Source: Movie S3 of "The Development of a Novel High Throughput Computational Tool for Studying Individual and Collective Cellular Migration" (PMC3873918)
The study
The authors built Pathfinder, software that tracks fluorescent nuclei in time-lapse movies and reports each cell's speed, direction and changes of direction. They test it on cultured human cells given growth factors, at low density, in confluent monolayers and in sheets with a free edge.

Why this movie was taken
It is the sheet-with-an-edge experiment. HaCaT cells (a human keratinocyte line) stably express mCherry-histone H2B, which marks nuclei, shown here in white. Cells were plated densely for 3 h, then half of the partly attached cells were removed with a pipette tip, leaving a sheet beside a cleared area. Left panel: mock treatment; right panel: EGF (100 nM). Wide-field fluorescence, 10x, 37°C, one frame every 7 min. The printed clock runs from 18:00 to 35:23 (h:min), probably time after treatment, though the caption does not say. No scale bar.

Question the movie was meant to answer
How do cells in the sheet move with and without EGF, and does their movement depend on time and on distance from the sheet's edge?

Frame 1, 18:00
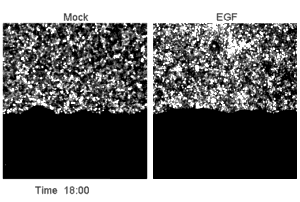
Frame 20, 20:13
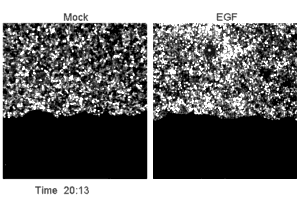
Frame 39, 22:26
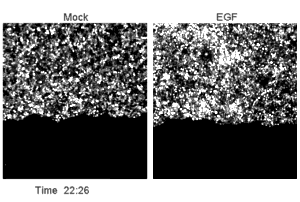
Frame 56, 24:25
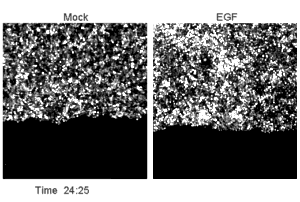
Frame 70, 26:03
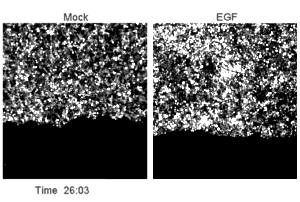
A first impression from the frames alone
Interior flow slides along the sheet, reverses sideways, then straightens while still advancing. Seen: the clearing and cluster drift to one side until about 23:22, hold briefly, drift back by a similar amount until about 29:00-30:00, then run nearly straight, advancing throughout. The front rows and the mock interior show no comparable return trip. Established: confined or confluent keratinocyte sheets can show vortices and slow collective velocity oscillations. Inference: an EGF-fluidised interior may carry a slow transverse oscillation or a passing swirl on top of edge-directed flow, damped as polarity locks to the front. Only one back-and-forth cycle is visible, so true periodicity cannot be claimed.

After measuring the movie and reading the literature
Sheet interior slides left, partly returns, then straightens
In the single EGF-treated skin-cell sheet filmed, the cells slid left for about five and a half hours, those far from the edge came back by a larger share than those near it, and the whole sheet then moved almost straight into the gap; the cause was not tested.

What could not be tested comes first: there is one EGF sheet, one mock sheet, no perturbation, and no view of the tissue above the field. The motion is measured; its cause is not.

The first reader saw cells deep in the EGF sheet drift sideways, pause, drift back, then head straight for the gap. Followed as 72 overlapping patches per panel, 69 of 72 EGF patches move left by at least 3 px and 60 of 72 then move right by at least 2 px. In the mock sheet it is 0 of 72. The isolated nucleus does the same: 9.6 px left, 5.5 px back, while advancing 27 px.

Two parts of the description need narrowing. The return is rarely equal to the outward trip: 4 of 72. It shrinks steadily toward the edge, from 0.85 of the outward leg at the rear to about 0.27 near the front. And the front cells are not exempt: they slide left as far as the rest, and what they lack is most of the return. The ending is also not quite straight: 51 of 72 patches show a small third leg to the left, up to 4.2 px. I had missed this, and it counts somewhat for an oscillation.

Stage motion does not fit. At one depth lateral velocity runs from -3.5 px/h at the left to about zero at the right, and the gradients are not those of rotation. No fixed mark exists in the EGF panel itself.

The turn comes at almost the same time at all depths (rho 0.04), somewhat later on the right. The rightward leg ends earlier near the front (frame 88) than at the rear (112), in the same sense in 9 of 9 columns, though weakly in one and irregularly in the side thirds when measured from the moving edge.

My reading, an inference at about 60%, is that EGF mobilises the packed interior into large streams and that edge-ward alignment overrides them. The paper shows such a stream in an edge-free EGF monolayer (Fig 6A) and plots alignment spreading from the edge (Fig 6E). Related waves of directionality are known in HGF-treated wounds, and edge-free HaCaT streams are known too. Against it, capture alone does not explain a change of sign, nor a simultaneous turn. A second stream entering from above is the likeliest source. A damped oscillation stays possible at about 17%, though its third leg is largest where the second is smallest.

The paper neither reports nor plots the reversal. What is new is one measured example. Many wells would decide: random sign and timing means passing streams, a shared period means oscillation.

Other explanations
(a) A second stream or swirl segment entering from above the field: not exclusive of the best explanation, and my likeliest source of the rightward leg (about 40%). For: rightward flow strongest at the rear centre-right. Against: curl mostly only about 0.01/h, no vortex seen; the region above is not filmed.
(b) Damped transverse oscillation (about 17%, raised after). For: two sign changes in many patches (51 of 72 with a third leg of at least 1 px), decreasing legs, near-simultaneous turn in depth. Against: return fraction varies from 0.26 to 0.85 by row; the third leg is largest at the front (about 2 px) where the second is smallest, the reverse of one damped mode; late lateral flow in the front converges on the concave part of the edge (f121-150), which may be bay filling (inference); no replicate.
(c) Elastic recoil (about 10%). For: partial return. Against: right-hand rear patches pass their starting point.
(d) Density or pressure gradient along the edge (about 11%). For: early divergence positive. Against: untested, display saturated.
(e) Stage motion or display artefact (about 2%): a rigid shift or rotation does not fit.

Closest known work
Nearest: PMC4109844 (Zaritsky 2014; passages read). Same: growth factor (HGF) drives directionality, edge-ward over edge-parallel speed, that spreads back from a wound edge. Differs: DA3 and MDCK cells; mean parallel velocity about zero over many wounds; no coherent lateral reversal in the passages read.
PMC3873918 (source, opened): reports the rearward spread of alignment in this experiment.
PMC7235313 (passages read): model in which swirling and directed migration coexist after barrier removal; simulation only.
PMC6131553 (Lång 2018; passages read): HaCaT sheets without an edge make EGFR-dependent streams with millimetre correlation; no edge capture.
PMC9371707 (passages read): keratinocyte sheet displacement on leaving quiescence; no reversal in the passages read. It cites Peyret 2019 on sustained oscillations of epithelial sheets (PMC6697349), which is not in the open collection, so the oscillation rival was not checked against it.
Left as new: only a measured, depth-graded lateral return in one EGF sheet.

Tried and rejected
'Similar amount' of return as a general claim (4 of 72). 'Front rows do not take part' (they take the outward leg). My own earlier 'no third leg' (wrong: 51 of 72). The turn as a wave from the edge (rho 0.04). Stage shift and rotation. Lone-nucleus track after f91 (identity jump). Front-contour correlation (too coarse). Closed vortex in view (none). Low-density movies as replicates (unsuitable). Absolute speeds (scale uncertain). All 10 literature searches used; none returned a coherent lateral reversal behind a free edge.

